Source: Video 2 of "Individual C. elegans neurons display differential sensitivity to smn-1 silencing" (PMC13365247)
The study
The authors silence smn-1, the C. elegans counterpart of the spinal muscular atrophy gene SMN1, by RNAi expressed only in chosen neuron types, and follow those neurons in living worms through development and adulthood.

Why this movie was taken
To follow D-type (GABAergic) motor neurons in one smn-1-silenced larva through the L1-to-L2 transition. In wild type, 6 DD neurons arise in the embryo and 13 VD neurons around the end of L1. RNAi is driven by Punc-25S; the strain is probably DUD2205 (not named in the caption). Pttr-39::mCherry (red) labels VD and DD neurons; Pflp-13::GFP (green) labels DD neurons only, so by design VD cells are red only and DD cells carry both colours. Co-injection markers (Pttx-3::GFP, Pchs-2::GFP) give green head fluorescence. Single merged view; the worm is held and fed in a microfluidic device, epifluorescence, 40x oil objective, about 20 °C. One frame every 15 min; printed clock 0 h to 22 h 15 min. No scale bar visible.

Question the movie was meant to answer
When and where do red-only VD neurons become visible in this animal, and how many?

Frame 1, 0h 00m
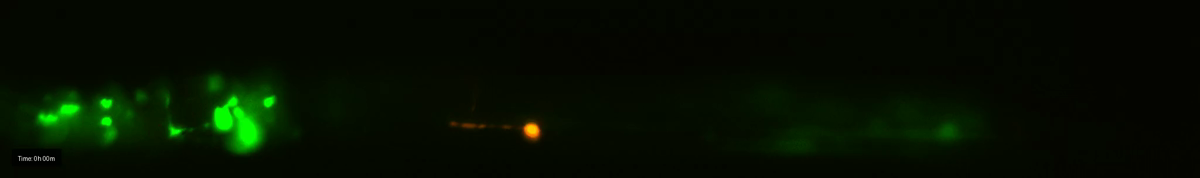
D-type motor neurons release GABA onto body-wall muscle, relaxing one side of the worm while the other contracts. The six DD neurons arise in the embryo. In normal larvae, DD output goes to ventral muscle first and shifts to dorsal muscle around the L1-to-L2 transition, as the 13 post-embryonic VDs take over ventrally. Here smn-1, whose product supports assembly of the splicing machinery, is silenced from a GABAergic promoter, so the movie asks whether new VDs appear despite the knockdown. A VD should carry Pttr-39::mCherry without Pflp-13::GFP.

At the start, the larva shows one clear D-type neuron, in the midbody. Its soma carries both reporters, so it is a DD, and its process runs toward the head, presumably along the ventral cord, with a very faint upward branch that may be its commissure. No mCherry-only soma is visible, as expected before VDs differentiate. The other five DDs are not evident: they may have been lost to the knockdown, express the reporters too weakly, or lie out of focus, and one frame cannot decide. Intense head GFP comes largely from the co-injection markers and could hide anterior DDs; the diffuse posterior glow is probably gut autofluorescence.

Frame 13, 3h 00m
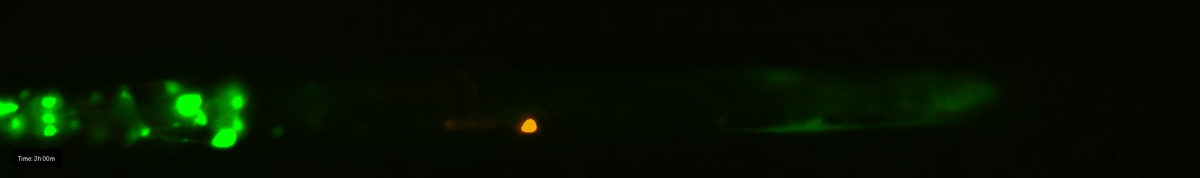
No new VD has become visible by 3 h: no mCherry-only soma appears along the body, so the single midbody DD remains the only clear D-type neuron. In normal L1 larvae, VDs arise from P-cell divisions late in the stage and must then differentiate before a GABAergic reporter can mark them. This larva is therefore probably still before that step, though its exact age is unknown and a delay from the knockdown cannot be excluded.

At 0h 15m and 0h 30m the DD and its process lie near the opposite side of the body and then return, so the larva probably rolled about its long axis. The soma is strongly blurred at 0h 30m during this roll. Afterwards it keeps both reporters and a compact shape. Its process looks dimmer and less beaded but holds its length, so the dimming is more likely a focus change than degeneration. The faint upward branch recurs about two-thirds of the way along the process, which strengthens its reading as the commissure.

Posteriorly, a thin GFP-channel line with a swelling now follows the ventral edge. It could be ventral-cord Pflp-13 signal rather than gut autofluorescence, as I earlier suggested, but without detectable mCherry it cannot be called a DD.

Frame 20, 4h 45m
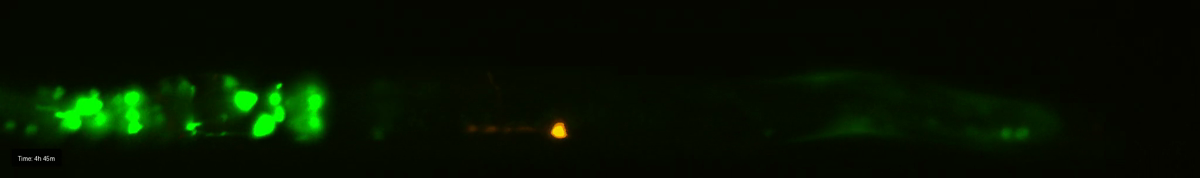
The larva still shows no VD at 4h 45m: no mCherry-only soma appears along the cord, so reporter-visible differentiation has not begun. The midbody DD keeps both reporters and a compact soma. Its anterior process sharpens into beads again and the upward branch recurs, so the earlier dimming was focus, not degeneration. The beads could be synaptic varicosities or knockdown-related swellings; fluorescence in the process alone cannot tell. The process measures slightly longer, but the worm is shifting and flexing, so this is not clear growth.

Faint GFP spots recur on the ventral side, behind the pharynx and again behind the midbody, moving with the body. They could be other DDs with weak Pflp-13 expression or out of focus, but no mCherry confirms them.

My suggested ventral-cord reading of the posterior line weakens: it broadens into a diffuse band with a dorsal counterpart, more like gut or muscle signal. The paired GFP spots near the tail lack mCherry, so they are not VDs; their identity is unclear.

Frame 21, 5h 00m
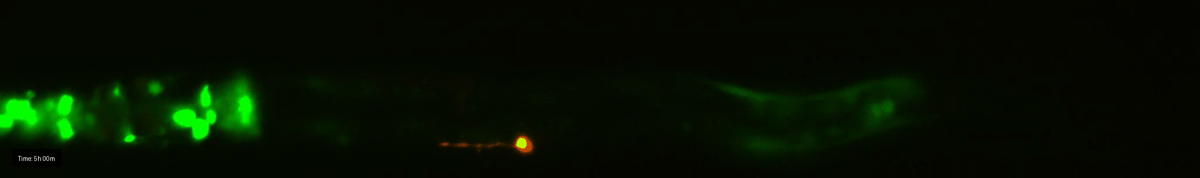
The larva has moved rather than developed: it slid forward in the channel and its tail curved dorsally. The midbody DD's distance to the head fluorescence grew while its distance to the paired tail spots shrank, so different body regions moved unequally. Body-wall muscle contraction probably drives this bending, which shows that the animal is alive and mobile, not how well its DD works.

No separate mCherry-only soma has appeared, so there is still no identifiable VD. The DD soma now has a GFP-rich centre with an mCherry rim, wider on its posterior-ventral side. A newly expressing VD pressed against it could look like this, but movement between the two colour exposures or a focus difference is likelier, because the rim lacks a distinct cell outline. A real VD should persist and separate in later frames.

The DD's anterior process stays continuous and about the same length, with finer beads, giving no sign of breakage. The faint ventral GFP spots ahead of and behind the DD are dimmer but still detectable, so they remain possible weak DDs.

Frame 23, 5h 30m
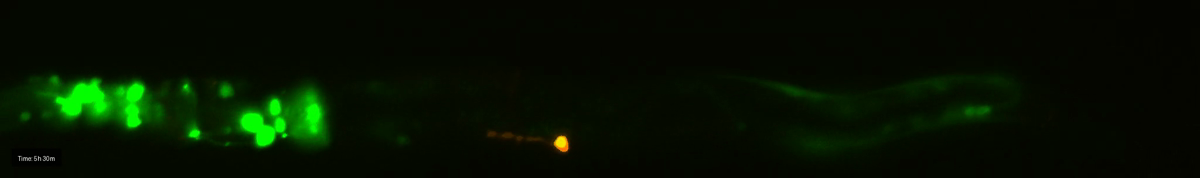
The larva is still moving without visibly adding neurons: no separate mCherry-only soma has appeared, so no VD can be identified. It slid forward by 5h 15m and then farther backward by 5h 30m, and the midbody DD first came closer to the head, then moved partly away again. That reversal fits local shortening and lengthening by body-wall muscle, so the wider head-to-DD spacing at 5h 00m was posture, not growth.

The DD's mCherry rim was nearly even at 5h 15m and is now thin, with the two reporters overlapping across most of the soma. This weakens the idea of a new VD pressed against it and favours focus or movement between exposures. Its anterior process persists but looks slightly shorter and blurred, probably tilted or out of focus rather than retracting.

A faint ventral GFP spot recurs on each side of the DD, at broadly similar distances, and both travel with the body. They could be weakly expressing DDs, but still lack detectable mCherry.

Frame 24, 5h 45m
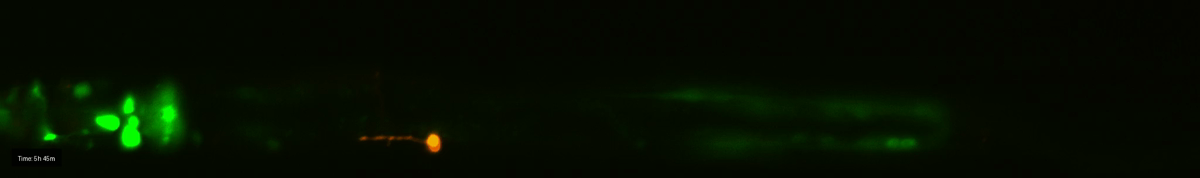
The larva has slid forward and straightened, still without adding an identifiable VD: no separate mCherry-only soma is visible. The dorsal arch in its tail has flattened, and the spacing from the midbody DD to the paired tail spots has widened more than its spacing to the head. Relaxation of the bent body-wall muscle probably accounts for this, since growth would not lengthen the body so unevenly in 15 minutes.

The DD's anterior process is sharply beaded again and about as long as before, which supports focus or tilt rather than retraction. Its faint upward branch now rises in mCherry almost to the dorsal side, strengthening the commissure reading. The soma's mCherry fringe is more evident again but has no outline of its own, so it still does not show a neighbouring VD.

The weak ventral GFP spot ahead of the DD keeps its distance, while the one behind moves farther away as the posterior body extends. Both therefore belong to the animal, but without mCherry their DD identity remains a guess.

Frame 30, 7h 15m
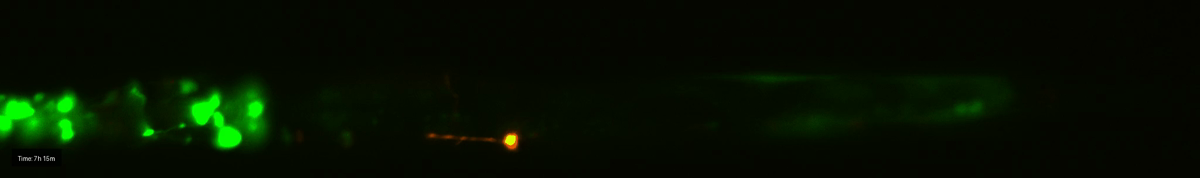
The larva is switching on its first new D-type somata. A very faint mCherry-only spot appears on the ventral side just behind the head at 6h 30m and is clear by 7h 00m, just behind a weak GFP spot. It travels with the body and keeps its spacing to that neighbour, which argues against camera noise. Its ventral position fits a VD beginning to accumulate Pttr-39::mCherry, perhaps after P-cell divisions in the cord.

The onset is not confined to the front. By 7h 00m the weak GFP spot ahead of the midbody DD also gains mCherry, so it could be a weak DD or a VD overlapping one. By 7h 15m at least one still fainter mCherry spot lies far behind the DD, and another seems to touch the front of the posterior weak GFP spot. The anterior signals are strongest, but the posterior cord follows within about 45 minutes. These are candidates at the detection limit, not yet a count.

The midbody DD keeps both reporters, its beaded process and its commissure. The process looks shorter while the body is drawn together around 6h 30m to 7h 00m and then re-extends, so bending or tilt explains its length better than growth or retraction. Head cells shift relative to one another, probably as the head bends or rolls.

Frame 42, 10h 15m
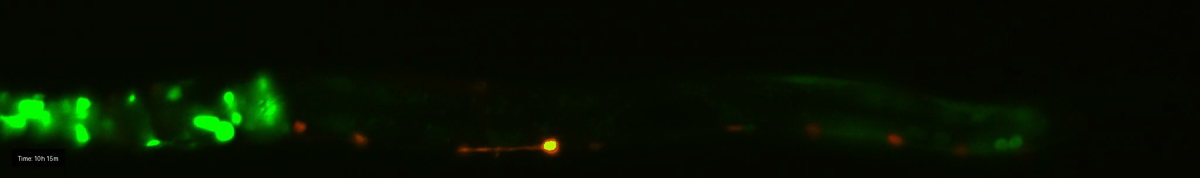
The larva is now switching on the Pttr-39 reporter all along its ventral cord, as expected if VDs are differentiating after P-cell divisions. The candidate behind the head persists and brightens, supporting a VD. Posterior somata are already faintly detectable by 7h 30m to 8h 00m, four stand in a row there by 8h 30m, and a very faint fifth appears beside the paired GFP tail spots by about 9h 30m. The soma just behind the midbody DD is discernible by about 8h 30m. Expression therefore starts within about two hours in most regions and rises over hours, with only the tail-most cell clearly late, rather than as one clear head-to-tail wave.

Eight somata are labelled by 10h 15m: two ahead of the DD, one just behind it and five posteriorly. Two remain ambiguous. The weak GFP spot ahead of the DD has become mCherry-bright, so it may be a weak DD or a VD overlapping one. The elongated posterior soma has a separate GFP spot just behind it, which fits a VD beside a weak DD.

This is fewer than 13, but dim or out-of-focus cells could be missed. Differentiation therefore appears to proceed despite the intended knockdown, whose promoter probably becomes active in VDs only as they differentiate. The DD and its process persist.

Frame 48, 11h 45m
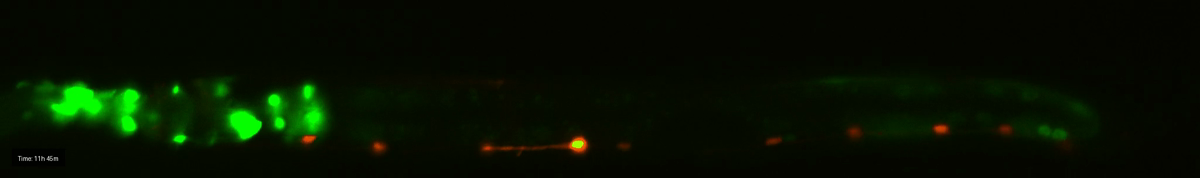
The developing D-type neurons are accumulating more Pttr-39::mCherry rather than clearly appearing in new places. The same eight labelled somata persist through the worm's sliding and tail bending, and most become about twice as bright in 90 minutes; the tail-most one beside the paired GFP spots stays dim. Continued transcription and mCherry maturation probably explain the brightening, although focus contributes.

The soma ahead of the DD still carries a little GFP under its mCherry, so it could be a VD overlapping a weak DD or a DD that gained mCherry late. At the elongated posterior soma, GFP stays just behind the mCherry, which fits a VD beside a weak DD better than movement between exposures. The swelling at the front of the DD's process also gains mCherry while its GFP hardly changes, so a VD may be developing there. The stretch behind the midbody still shows no soma, and this could mean missing, dim or hidden VDs.

Faint mCherry threads begin to link the posterior somata, probably their ventral-cord neurites. A faint mCherry line recurs dorsally ahead of the DD. It was already traceable before any VD appeared, so it is probably the DD's own dorsal-cord process. The DD's ventral process shortens and recovers with posture.

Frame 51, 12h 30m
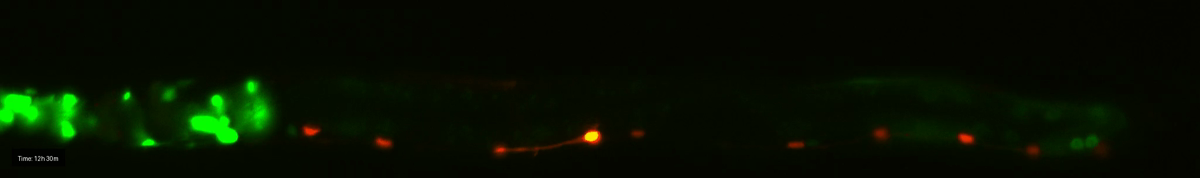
The D-type neurons keep their reporter identities through this interval, and no clearly separate new VD soma appears. The larva slides backward and extends by 12h 15m, then moves forward again. The head draws away from the cord neurons far more than those neurons separate from one another, so anterior stretching or head movement explains the spacing better than growth or neuron migration.

This shift isolates the first candidate behind the head from the head GFP: it is mCherry-only, with a faint GFP spot just ahead of it, which strengthens the reading of a VD beside a possible weak DD. The GFP also stays behind the elongated posterior soma, and the dim candidate near the tail recurs in every frame.

The count therefore holds at about eight candidates. The swelling at the front end of the DD's process now rivals them in brightness, so it could be a ninth VD rather than the varicosity I assumed. Faint mCherry threads between posterior somata are probably ventral-cord neurites.

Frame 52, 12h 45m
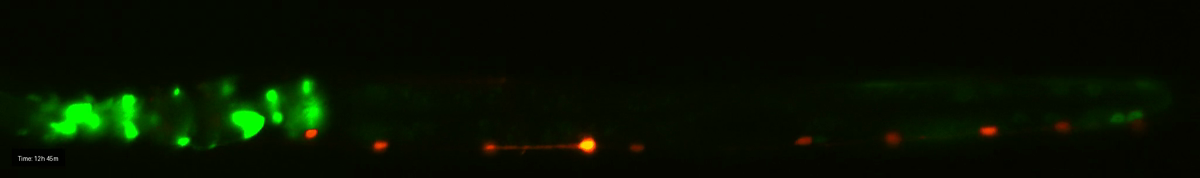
The larva redistributes its length without adding a VD. Its head draws back toward the midbody and spacings in the anterior cord shrink slightly, while posterior somata spread apart and the tail straightens; the midbody DD hardly moves along the body. Body-wall muscle probably shortens the front and relaxes behind, since opposite changes within 15 minutes cannot be growth or neuron migration. The head's return supports the earlier reading that its separation from the cord was postural.

All eight mCherry-only candidates persist in the same order. The first again lies against the head GFP, so a weak DD just ahead of it can no longer be tested here, but its own mCherry remains distinct.

The swelling at the front of the DD's process stays compact and soma-like, joined to the DD by a taut, thin line. That modestly favours a ninth VD, though a varicosity remains possible. The stretch behind the midbody is still empty, with no candidate emerging as it extends.

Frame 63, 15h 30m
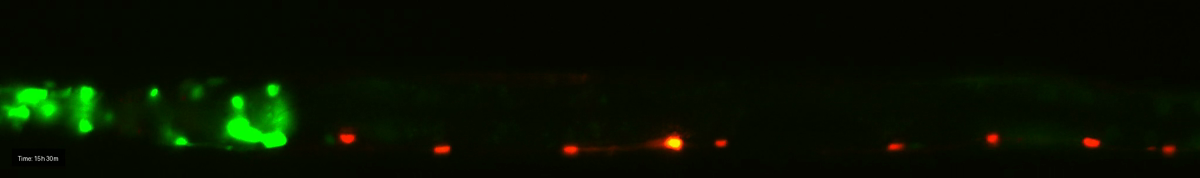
The new D-type neurons hold their places, build up reporter and extend neurites rather than gaining clear new members. The faint soma just behind the midbody DD and several posterior ones become two to three times brighter, consistent with continued Pttr-39::mCherry accumulation, though focus contributes. From about 13h 45m a thin mCherry line also runs along the dorsal side above the posterior somata, where no DD with mCherry is seen, so it probably comes from VD processes that have reached the dorsal cord, as VD commissures normally do [PMC5101602]. Ventrally, a neurite reaches forward from the first posterior soma part-way into the empty stretch.

The swelling at the front of the DD's process stays compact and now matches neighbouring somata. Its mCherry rises while its GFP stays flat, so its share of GFP falls nearly to that of the other VDs. I now read it as a probable ninth VD. The soma nearest the tail, still present at 15h 15m, has slid out of view, so nine remains the working count. A tiny recurring mCherry dot ahead of the last visible soma is more likely a neurite bead than another cell.

A weak GFP spot reappears ahead of the first VD each time the head pulls away, supporting a weak DD there, and the one behind the elongated soma also persists. Cord spacing lengthens and shortens repeatedly with posture, but its net rise of about a tenth suggests some growth. The stretch behind the midbody has no soma, leaving a missing, hidden or late VD possible.

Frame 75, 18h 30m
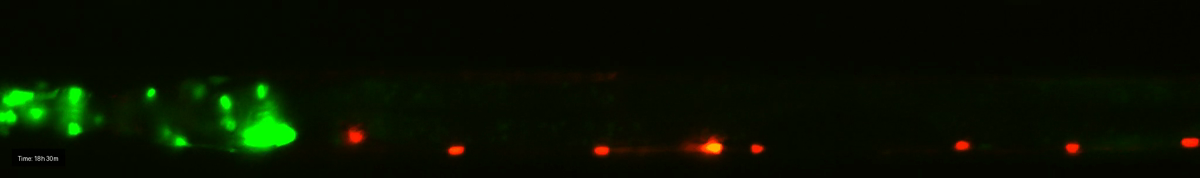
The D-type neurons have settled into a stable set: no new soma joins the cord, and the same working count of nine mCherry-bright somata stands. All nine are in view together at 15h 45m; afterwards the tail-most cell stays out of view, and the next one is seen when the tail is drawn in and leaves again at 18h 30m. No VD is visibly lost.

The soma I called elongated behind the midbody becomes rounder and brighter, probably through continued mCherry accumulation plus focus or cell rotation. A weak GFP spot keeps its place just behind it and another just ahead of the first VD, both fainter by 18h 30m. Their fixed spacing and lack of mCherry support weak DDs beside those two VDs. The second soma from the head keeps more GFP than the other mCherry-bright somata, so it may be a DD or a VD overlapping one.

The cord lengthens, shortens and extends again, mainly by posture; its somewhat longer final span may include growth. The gap behind the midbody widens without revealing a cell, favouring a missing or undetected VD over one hidden by crowding, while the neurite entering it from behind persists. The dual-reporter DD remains, but its ventral process is now thin, no longer beaded, and shows little GFP.

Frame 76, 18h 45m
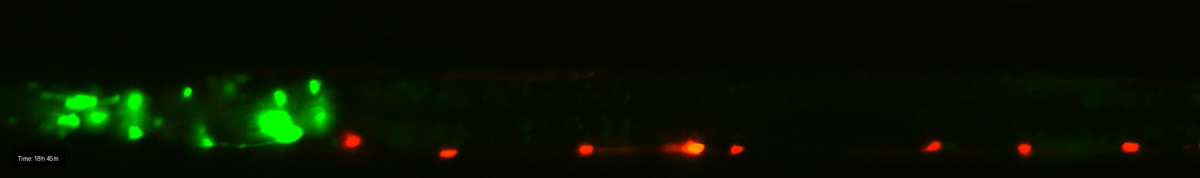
The larva shortens along its whole length without adding or losing a VD. The pharyngeal region draws backward while the cord neurons move forward with the body, and spacing between somata shrinks everywhere: by roughly 5% around the midbody DD, but nearly a fifth between two posterior VDs. Body-wall muscle contraction, strongest posteriorly, probably explains this, since neurons would not migrate together this fast. The longer cord at 18h 30m was therefore probably mostly stretch, and is weaker evidence for growth than I suggested.

The same seven mCherry-bright somata remain in order around the dual-reporter DD. The two posterior-most candidates stay out of view, leaving nine as the working count. As the gap behind the midbody shortens, still no cell appears there.

The DD's process is again traceable to the probable ninth VD, so its faintness was not breakage. GFP-bright head cells slide unevenly past one another and nearly reach the first VD, but the weak ventral GFP spot just ahead of that VD is still visible at their edge. The spot behind the posterior VD also holds its place, so both possible weak DDs travel with their neighbours.

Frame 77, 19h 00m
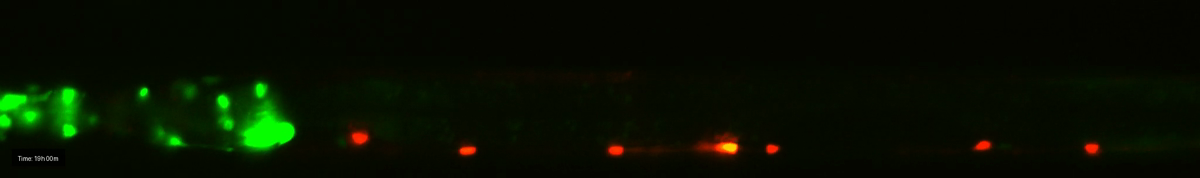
The larva re-extends without adding or visibly losing a VD. Its head moves forward while the cord neurons shift backward, and spacing widens along the cord: only about 3 to 4% beside the midbody DD, but about a fifth between the two posterior VDs that had drawn together most. Body-wall muscle relaxation probably reverses the contraction at 18h 45m, and this quick recovery rules out migration as the main cause.

Six mCherry-bright somata remain in order around the dual-reporter DD. The next posterior VD has probably left the field with the stretch, so three are now out of view and the working count stays at nine. The gap behind the midbody reopens, still empty of somata.

The head's withdrawal exposes the region just ahead of the first VD, where the weak GFP spot is faint but present at its usual distance, so a weak DD there keeps its support. Some GFP-bright head cells move forward much farther than the large ventral GFP mass, consistent with tissues sliding or rolling. The DD's process still reaches the probable ninth VD.

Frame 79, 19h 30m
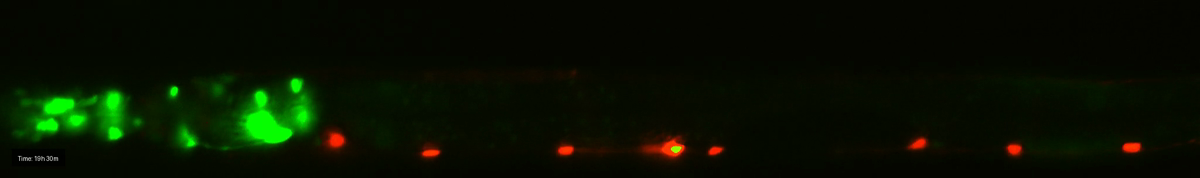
The larva shortens again in stages, with no sign of a new or lost VD. By 19h 15m the posterior cord has drawn together by about a tenth. Over the next 15 minutes the stretch behind the midbody partly re-extends, while the first two VDs draw closer and the head cells crowd backward toward the cord. Body-wall muscle probably contracts posteriorly first and then anteriorly, as neuron migration would not give such quick, partly reversing changes.

This shortening brings a posterior VD back into view, so seven mCherry-bright somata flank the dual-reporter DD and two remain unseen. The working count stays at nine, and the gap behind the midbody still holds no soma.

The DD's GFP-rich centre with an mCherry rim returns after near-complete overlap at 19h 15m, favouring focus or movement over a hidden VD. Its process still reaches the probable ninth VD. The weak GFP spot ahead of the first VD is clear at 19h 15m and still shows at the edge of the advancing head signal at 19h 30m, again without mCherry of its own.

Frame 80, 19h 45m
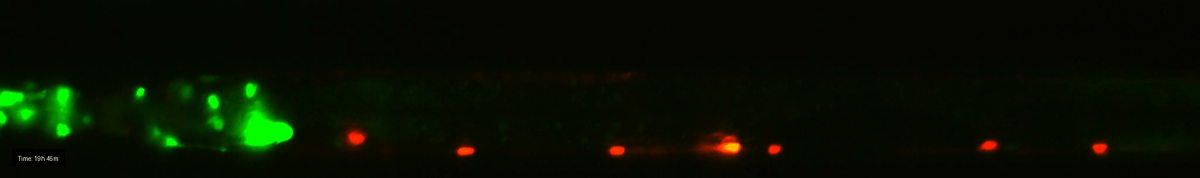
The larva re-extends along its whole length, with no VD visibly added or lost. Head cells move forward while the cord neurons shift backward. Spacing grows by about 12 to 16% between the first three VDs and between the two posterior VDs still visible, but only about 3 to 4% just ahead of the midbody DD. Relaxation of body-wall muscle probably reverses the 19h 30m shortening. The large ventral GFP mass barely moves as nearby head cells slide forward past it, so head tissues again shift unequally.

Six mCherry-bright somata flank the dual-reporter DD. The next posterior one has evidently been carried out of view, so three are unseen and the working count stays at nine. The gap behind the midbody widens, still without a soma.

The DD's reporters now overlap, with an mCherry fringe on its dorsal-anterior side. Its changing shape favours movement or focus over a hidden cell. The brighter part of the dorsal mCherry line travels with the body and still ends above the probable ninth VD, consistent with the DD's dorsal process, while a fainter line continues above the posterior VDs. With the head withdrawn, the weak GFP spot ahead of the first VD remains faintly visible, so a weak DD there is still supported.

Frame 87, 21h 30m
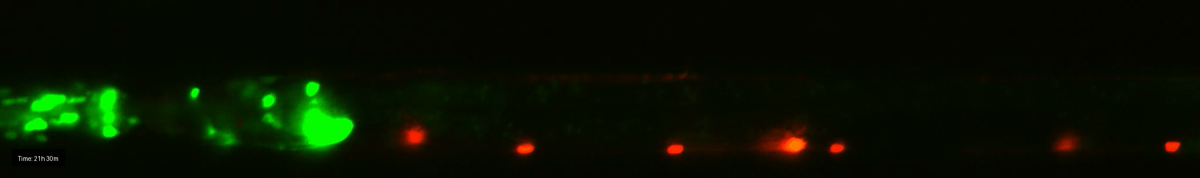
The larva briefly contracts and then re-extends, and its VD set stays the same. By 20h 00m the visible cord is about 7% shorter, bringing a posterior VD back into view. By 20h 15m it has recovered and that cell is gone again, a reversal quick enough to implicate body-wall muscle. Head and cord neurons then move backward together, mainly after 21h 00m, so the whole body slides.

Six mCherry-bright somata still flank the dual-reporter DD and three are unseen, leaving nine as the working count. The gap behind the midbody ends about 7% wider, still without a soma, while the posterior pair lies slightly closer. That unevenness fits posture better than uniform growth.

The first VD and the one beyond the gap become diffuse while their neighbours stay sharp, and the weak GFP spots beside these two cells blur away with them, so a depth difference is likelier than degeneration. The DD also blurs; its peak GFP falls by about a third, but its total GFP changes little, which favours focus over falling Pflp-13 output. Its ventral process is hard to trace. The dorsal mCherry line instead becomes stronger and beaded, from ahead of the DD to above the posterior VDs, consistent with dorsal-cord neurites filling with reporter, though a shift of focus could contribute.

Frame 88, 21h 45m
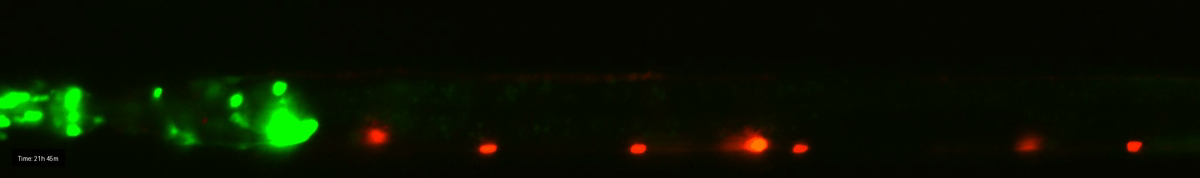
The larva slides forward almost as a rigid body, and its VD set does not change. Head cells, cord neurons and the dorsal mCherry line all move by nearly the same amount, and spacing between somata holds to within about 1%. Unlike the earlier bouts, this shows no appreciable local body-wall muscle contraction: the animal was probably displaced as a whole, by locomotion or by flow in the channel. Spacing that stays this constant also gives no sign of growth or neuron migration over 15 minutes.

Six mCherry-bright somata still flank the dual-reporter DD. The slide exposes a little more posterior cord, but none of the three unseen cells comes back, so nine remains the working count. The gap behind the midbody still holds no soma.

The first VD and the one beyond the gap stay diffuse while their neighbours remain sharp, which fits a different depth, although a change in those cells cannot be excluded. The DD keeps a GFP-containing centre, so its reporter has not been switched off.

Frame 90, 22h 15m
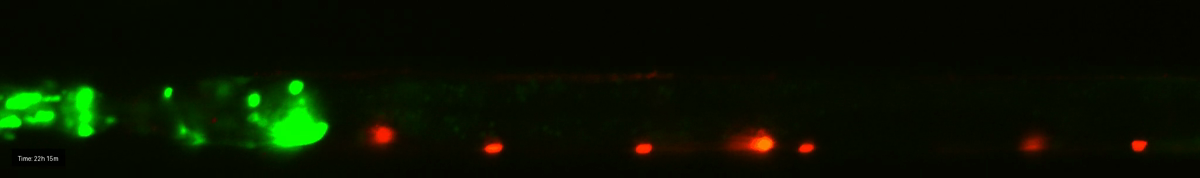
The larva ends the recording with a stable VD set. Its cord neurons slide backward almost together, mostly in the first 15 minutes, with spacing nearly unchanged, so there is no sign of migration. Head cells move farther, the dorsal ones about twice as far as the large ventral GFP mass, which suggests that head tissues bend or roll.

Six mCherry-bright somata still flank the dual-reporter DD, and three seen earlier remain out of view. The first VD looks slightly more compact, favouring a depth change over degeneration; the one beyond the empty gap stays diffuse. The beaded dorsal mCherry line now runs from near the head to above the posterior VDs, with a weak stretch over the gap, and the ventral neurite still reaches forward part-way into it.

The movie therefore shows a first faint candidate at 6h 30m, eight labelled somata by about 9h 30m, and nine overall. Eight are probable VDs; the second from the head also carries some GFP and could be a DD or a VD overlapping one. Reporter-visible differentiation proceeds despite the intended knockdown. Fewer than the normal 13 could mean missing, dim or out-of-view cells, and without a control animal neither loss nor delay can be assigned to smn-1. Only one DD is clear throughout, but weak GFP beside the first VD and beside the one beyond the gap, seen until focus drifted near the end, suggests that other DDs survive with little reporter.

